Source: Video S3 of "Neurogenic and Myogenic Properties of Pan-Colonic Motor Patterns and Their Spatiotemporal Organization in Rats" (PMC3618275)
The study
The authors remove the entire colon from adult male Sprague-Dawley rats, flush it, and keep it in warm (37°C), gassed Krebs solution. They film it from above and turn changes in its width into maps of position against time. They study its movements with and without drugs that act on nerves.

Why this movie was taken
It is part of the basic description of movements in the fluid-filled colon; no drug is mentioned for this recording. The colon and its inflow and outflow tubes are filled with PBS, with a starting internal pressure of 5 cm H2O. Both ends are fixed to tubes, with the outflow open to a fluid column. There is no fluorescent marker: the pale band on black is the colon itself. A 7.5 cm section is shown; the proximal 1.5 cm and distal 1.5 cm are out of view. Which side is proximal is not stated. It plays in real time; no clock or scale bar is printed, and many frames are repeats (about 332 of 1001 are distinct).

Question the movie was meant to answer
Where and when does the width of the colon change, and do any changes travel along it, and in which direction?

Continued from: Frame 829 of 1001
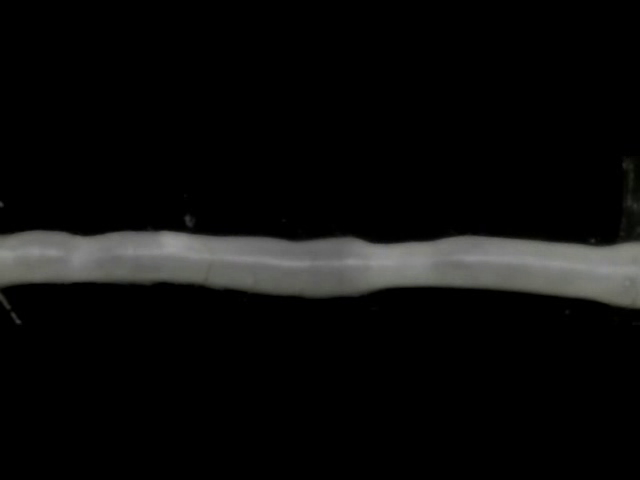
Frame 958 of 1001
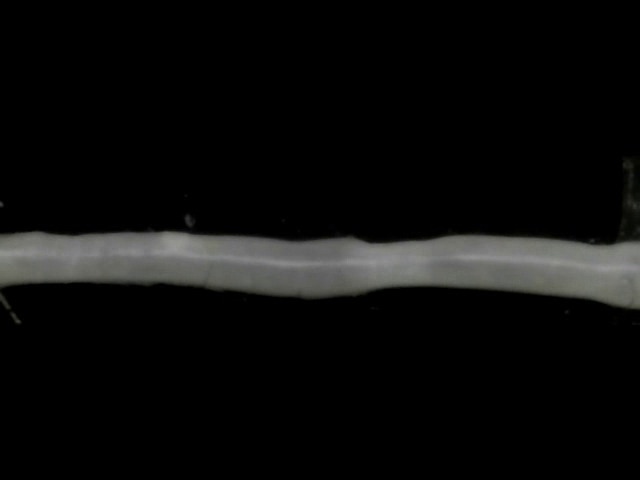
The colon has settled back to a filled, mostly relaxed tube in which only weak, rhythmic contractions of circular muscle continue near the end where the first large contraction began. A ripple with a notch about a tenth of the tube's width deep leaves its starting site, about 1 cm in on the earlier scale assumption, in both directions. Its outward dip reaches the edge of the view within about 70 frames, while a shallower one runs inward for about 8 mm in roughly 35 frames. About 115 frames after that ripple began, another notch deepens at the same site, then flattens and begins to shift outward.

One site firing repeatedly and sending ripples both ways fits a local pacemaker. In this preparation, low-amplitude ripples often change direction, persist when nerves are blocked and are attributed to interstitial cells of Cajal of the submuscular plexus (PMC11101669); that driver is likely here, but not shown. No ripple recruits a lasting ring, so such activity alone evidently does not trigger a large contraction. The neck keeps its width, supporting persistent local tone, and the rest of the colon stays quiet.

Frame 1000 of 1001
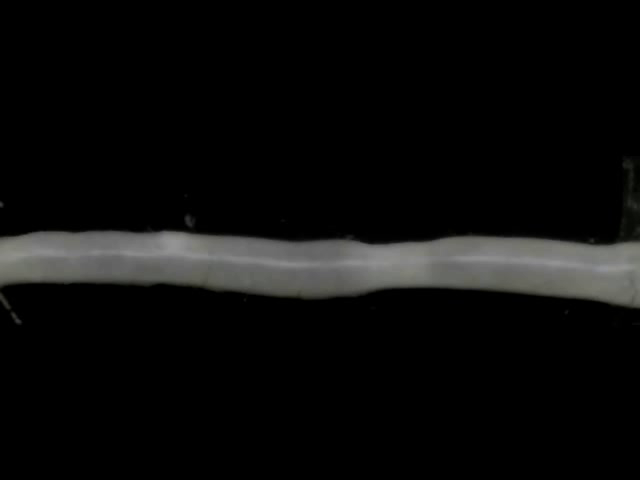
A weak contraction of the circular muscle is spreading both ways along the colon near the end where the first large contraction began. Its outward notch and the paler wall beneath it move together over roughly 6 mm on the earlier scale assumption, while wall it has passed re-expands into a bulge, and end as a slight narrowing at the outermost visible wall. At the same time a fainter dip passes inward, in the direction the large contractions took, and shows briefly as a shallow notch beside the sharp bend before fading.

This repeats the pattern of the preceding ripple from the same starting site, which fits pacing by interstitial cells of Cajal and conduction through coupled muscle in both directions, though nerve input is not tested.

The neck and the rest of the colon do not visibly change, so the ripple displaces little fluid and recruits no lasting ring. The colon thus shows two movement patterns: large, lasting contractions that spread one way, and small ripples that leave a common origin in both directions.

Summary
The isolated colon's own wall makes these movements: circular muscle narrows the tube, and distension by fluid probably helps excite it. At first (frames 1-127) the colon is filled and open, with only weak local ripples. By frame 253 a strong contraction has formed near one end. By frame 319 a second has grown from a waist past mid-length, with open colon between them. Both then recruit muscle in the same direction (frames 319-445), while muscle already contracted stays short. The chamber between them distends to about a quarter or more above its resting width by 415, and the colon beyond the second stretches by nearly a fifth. Both fronts slow together from about 375. The second contraction releases at its rear from about 445 and its front stalls by about 508. The first relaxes almost at once over more than a centimetre at about 495-510, and the chamber's fluid probably flows back into it. Muscle near the first front still shortens and narrows the chamber until about 634, while the visible colon refills. By 829 the colon is mostly relaxed, and weak ripples continue to the end. Enteric excitation would explain the large contractions and muscle pacing the ripples. In this preparation, tetrodotoxin abolishes long-distance contractions and leaves ripples (PMC11101669), but neither mechanism was tested here. Times are frame numbers, because the frame rate is not stated.

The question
The movie answers this largely. Width changes most at two sites: the end where the first contraction starts (from about frame 253) and the region past mid-length (from about 295-319). Both contractions spread away from that end, shown by their advancing fronts in frames 253-478 and the first one's continued narrowing of the chamber through about 586. If the movie runs at 30 frames per second and the view spans 7.5 cm, the first front advances at about 3 mm/s, close to the 3.5 mm/s reported for long-distance contractions (PMC11101669). Travel of front and rear together is brief for the second (445-478); the first releases mostly all at once rather than as a moving ring. Weak ripples start about 1 cm in from the outer visible wall, at about frames 722, 831 and 947, and travel both outward and inward for roughly 8-10 mm when followed to the end. The proximal end is not marked. Long-distance contractions start proximally and run anally (PMC11101669), and those in the study's other recordings start at this same side, so the large contractions probably run anally. The ripples would then run both orally and anally. Only one large episode was seen.

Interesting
1. The second contraction starts at a waist present in frame 1, ahead of a stretch of colon that is skipped, and a narrowing remains nearby at frame 1000. Another recording from this study, labelled an interrupted long-distance contraction, shows a similar skip. A zone of raised tone could favour initiation, or displaced fluid could trigger it. I am moderately sure of the association but unsure of the cause. Test: map many episodes, then relax this zone locally and see whether initiation moves.

2. Large contractions spread one way, while ripples leave one site in both directions about every 110 frames. They may have different drivers, nerves working with muscle pacing for one and muscle pacing alone for the other. I am confident of the directions for three ripples, and tentative about the drivers here. Test: apply tetrodotoxin while recording width, muscle voltage and interstitial-cell calcium.

3. Muscle stays contracted long after the front passes, then releases in two ways: nearly simultaneously along most of the first contraction, but step by step in the second, whose rear yields first and whose last tight muscle lies just short of the far shoulder. Both fronts slow before any release, when the chamber is most stretched. A shared excitatory drive may end, or inhibitory nerves or fluid pressure may contribute. I am confident of the timing, but not of its cause. Test: block nitrergic and purinergic inhibition, and measure pressure in the chamber and at both ends.

